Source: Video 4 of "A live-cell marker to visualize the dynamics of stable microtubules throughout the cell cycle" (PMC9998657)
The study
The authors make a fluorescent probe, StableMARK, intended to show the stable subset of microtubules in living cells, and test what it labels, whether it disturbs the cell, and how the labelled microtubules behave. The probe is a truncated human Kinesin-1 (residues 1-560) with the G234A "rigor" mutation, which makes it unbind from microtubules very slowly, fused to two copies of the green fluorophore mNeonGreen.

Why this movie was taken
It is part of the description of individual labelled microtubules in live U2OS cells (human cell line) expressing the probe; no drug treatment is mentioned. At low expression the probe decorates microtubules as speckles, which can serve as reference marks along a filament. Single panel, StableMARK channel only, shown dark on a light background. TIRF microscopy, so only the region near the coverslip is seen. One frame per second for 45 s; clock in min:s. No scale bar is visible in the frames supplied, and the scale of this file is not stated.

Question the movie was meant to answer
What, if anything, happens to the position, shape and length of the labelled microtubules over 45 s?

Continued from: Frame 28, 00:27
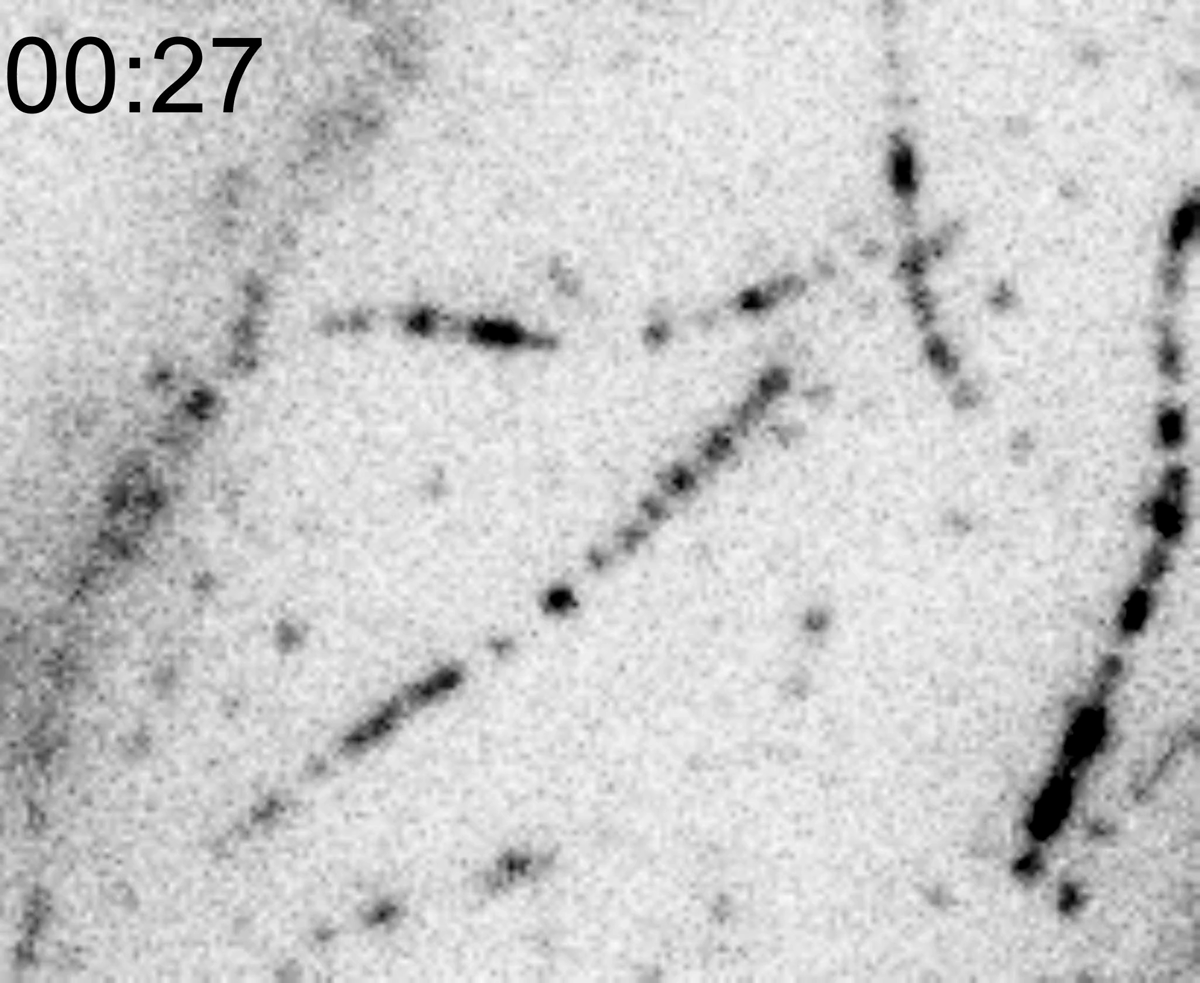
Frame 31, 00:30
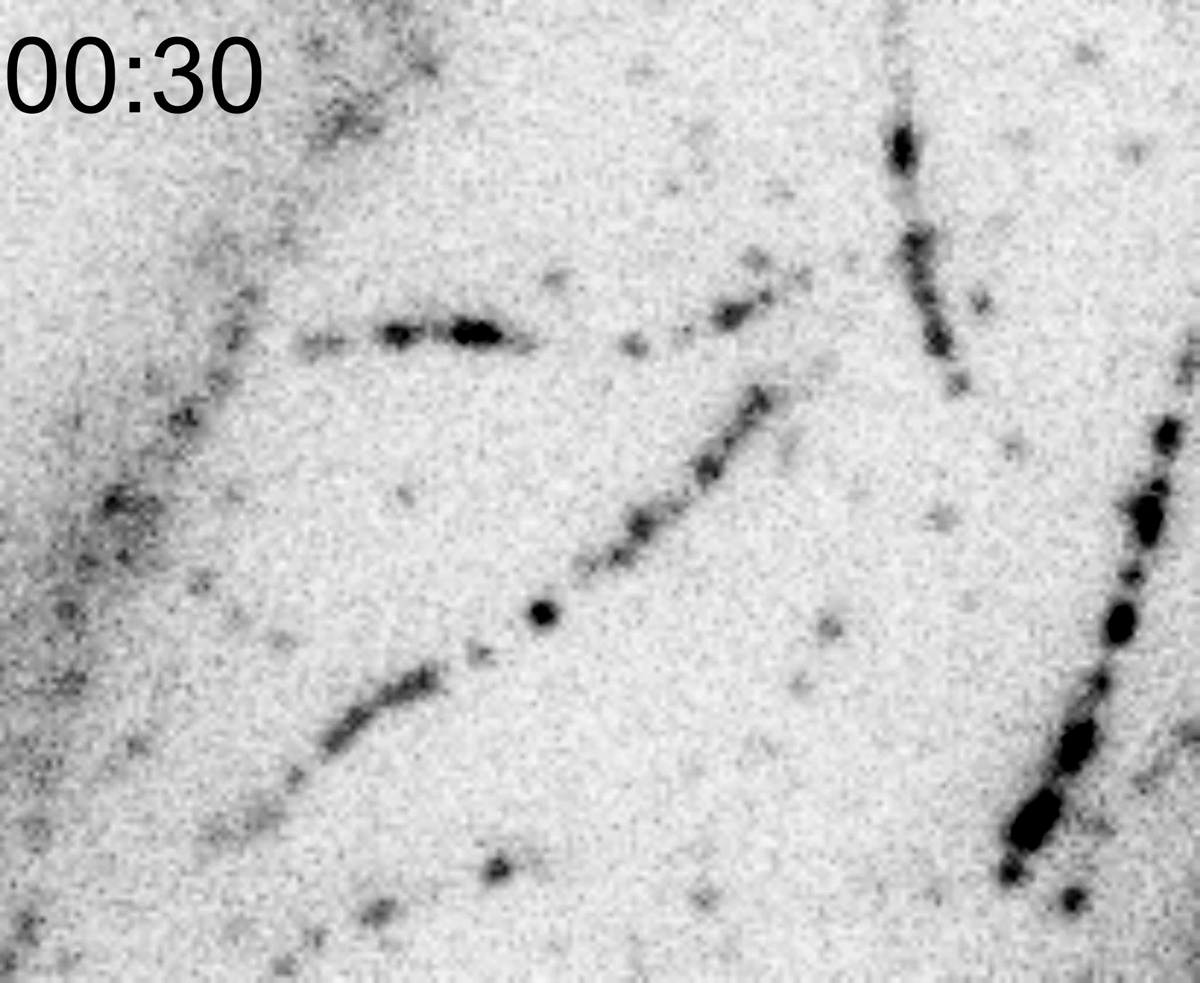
The heavily labelled filament lurches forward and then partly recoils, as if a motor pulled it against an elastic restraint and lost its grip. Its speckles and end jump together between 00:27 and 00:28, then slide back by 00:30, keeping some net advance, while the speckle beside its end stays put. Its rear portion also swings sideways, so its bend as well as its lattice is shifting.

The straight microtubule leaves its pause and reverses, mostly after 00:28. Its leading end and speckles retreat together, but the faint rear hardly retreats and gentle waves appear along the shaft. Compression against a restrained rear probably causes this mild buckling; retreat of the leading end therefore need not mean depolymerization.

The arched microtubule jerks back, forward and back again, ending slightly farther back, while the crossing filament resumes its earlier slide only between 00:29 and 00:30. These differently timed movements argue against drift. Reversals suggest opposing motors or elastic recoil, which speckles alone cannot separate.

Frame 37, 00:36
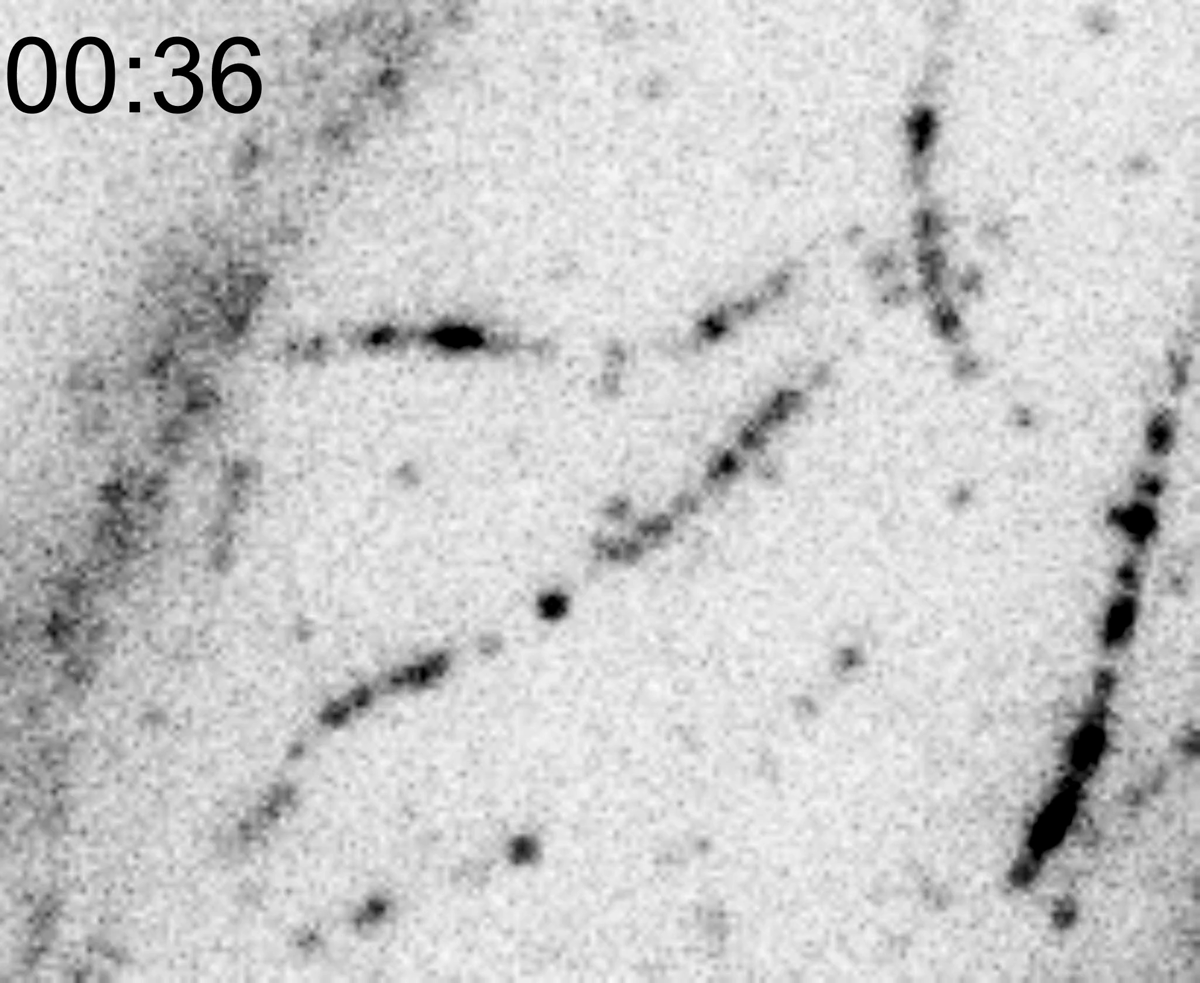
The crossing filament and the heavily labelled filament show that forces on these stable microtubules keep reversing, so lattice movement over seconds is not steady transport. The crossing filament continues the slide it had resumed, its speckles drawing the free end along toward the crossing until about 00:33. It then stalls and slips part of the way back while its lower part bows. The heavily labelled filament again lurches forward until 00:32 and recoils within a second, ending with almost no net advance. This repeat supports a motor pulling against an elastic restraint, though opposing motors would look similar.

The straight microtubule loses its waves by 00:31 and regains a little forward ground, so its mild buckle has relaxed. From 00:33 its faint rear kinks sideways, probably under a local lateral force. The arched microtubule jumps forward at 00:34, then slides back past its 00:30 position. Small speckles now flank the crossing, but whether they belong to its far end is unclear. Speckle order persists on each filament, and no length change can be established.

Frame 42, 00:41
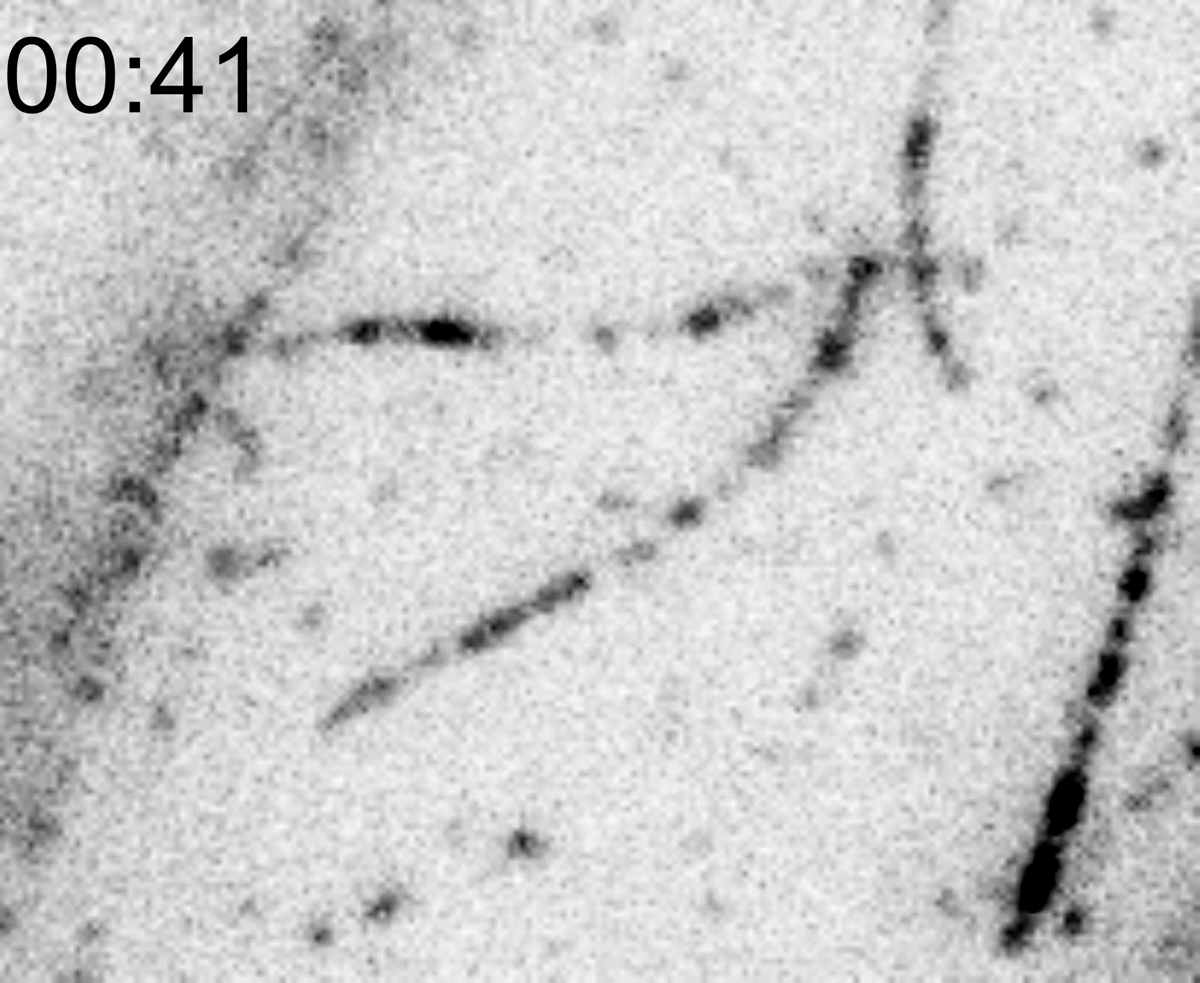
The straight microtubule is hauled forward as one intact lattice, its largest move since the last pause. It barely moves until 00:39, then accelerates through 00:41; its isolated speckle, dense stretches and rear end all travel about the same distance, so the rear retreats by transport, not depolymerization. The rear slides up to and out of its sideways kink, leaving it straight, which suggests tension from ahead. Its leading part now curves up to the arch near the crossing. Motors, probably on another filament, may steer it there, or it may be deflected by an obstacle.

The arched microtubule hardly shifts despite this apparent contact, so little force passes between them. Faint label now runs from it across the crossing filament, making it likelier that the flanking speckles belong to its far end. The heavily labelled filament glides on steadily this time, without recoil, while the crossing filament slips on slightly in its reversed direction, free end leading.

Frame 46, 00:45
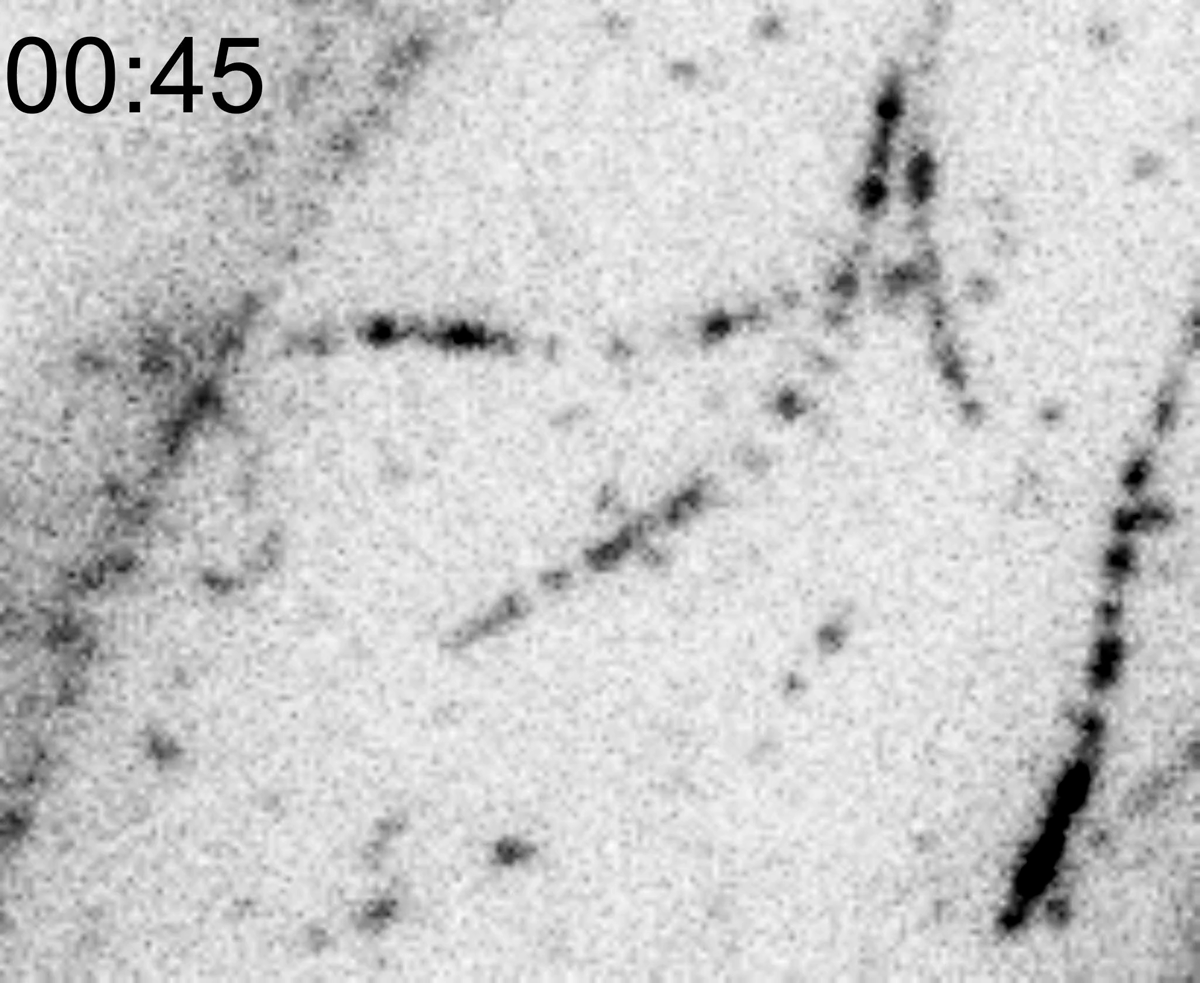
The straight microtubule keeps being hauled forward, fast until 00:42 and then slower, and its front passes the arch to run alongside the crossing filament. Leading dense speckles, isolated speckle and rear end all travel about equally, so one lattice is still sliding. This alignment favours steering along the crossing filament or a shared, unlabelled track, and the arch clearly was not an obstacle. Label just behind the front fades while the speckles on either side persist, probably because that stretch lifts out of the TIRF layer at the crossing, though probe loss is possible.

The crossing filament moves little until 00:44, then jumps in the opposite direction to the straight microtubule's front, its dense mark and free end together. Motors bridging the two could slide them oppositely, but the mismatched timing argues against simple coupling. The arch shifts slightly forward, mainly at the end; the heavily labelled filament recoils slightly, then bows sideways.

Over 45 s, these microtubules repeatedly changed position and shape while keeping recognizable speckle patterns. No growth or shortening is demonstrated: here, stable polymer is still mechanically mobile.

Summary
StableMARK, a rigor kinesin-1, holds onto long-lived microtubules, so its speckles act as fixed marks on each lattice. In this U2OS cell, those lattices are pushed, pulled and bent by forces that start, stop and reverse within seconds. The straight microtubule slid forward in bursts (00:01–00:03, 00:14–00:16), paused around 00:24, and backed up with gentle waves by 00:30. It was then hauled far forward from 00:39, passing the arch to lie beside the crossing filament. The arch slipped back and deepened its bend between 00:05 and 00:11, released it by 00:20, then slid far back along its own curve. Its far end overlapped the crossing filament, so the two at first looked like one hook. The crossing filament slid lengthwise, later reversing more than once. The heavily labelled filament moved roughly the opposite way, with lurches and recoils around 00:28 and 00:32. Because neighbours moved at different times and in different directions, local forces are responsible rather than drift. Motors such as kinesin-1 or dynein, working against elastic restraints, are the probable source, but none is visible here. In kidney epithelial cells, dynein bends microtubules by driving them toward transient pinning points, whose release lets the bends relax [PMC4790857].

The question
The labelled microtubules change position and shape, while their length shows no clear change. Position and shape are answered clearly: compare 00:00, 00:15 and 00:24 for sliding and unbending, 00:36 for the kinked rear, and 00:45 for the long final slide. Length is answered only partly. On the straight microtubule, the leading dense label, isolated speckle and visible rear keep nearly the same separations from 00:15 to 00:45. The crossing filament's dense mark and free end also stay about equally far apart. This favours intact lattices being transported, not treadmilling. Unlabelled tips could still grow or shrink unseen: in another movie of the study, an EB3 comet moves away from the end of a StableMARK-labelled stretch, as expected if the polymer grows beyond the label. TIRF also hides any stretch that leaves the coverslip.

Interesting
1. The straight microtubule turns to run alongside the crossing filament by 00:45. Motors or crosslinkers may guide stable microtubules along one another. Confidence is moderate for the alignment and low for guidance; imaging all microtubules while inhibiting kinesin-1 or dynein would test it.

2. The heavily labelled filament twice lurched forward and recoiled within a few seconds. A motor stretching an elastic tether and then detaching could do this, as could opposing motors. The recoil is visible, but its cause is uncertain. Faster imaging with vimentin or actin labelled, and laser cutting of the filament or its surroundings, could separate these.

3. The very dense stretch travels with the speckles of its own filament, so its density belongs to the polymer rather than to a site in the cell. It could be a bundle, or a lattice state that binds kinesin-1 especially well; StableMARK-labelled microtubules in U2OS cells mostly have an expanded lattice [PMC11471893]. Confidence is high for co-transport and low for the cause. Correlative electron microscopy would count filaments, and staining for acetylated and detyrosinated tubulin would test modification.

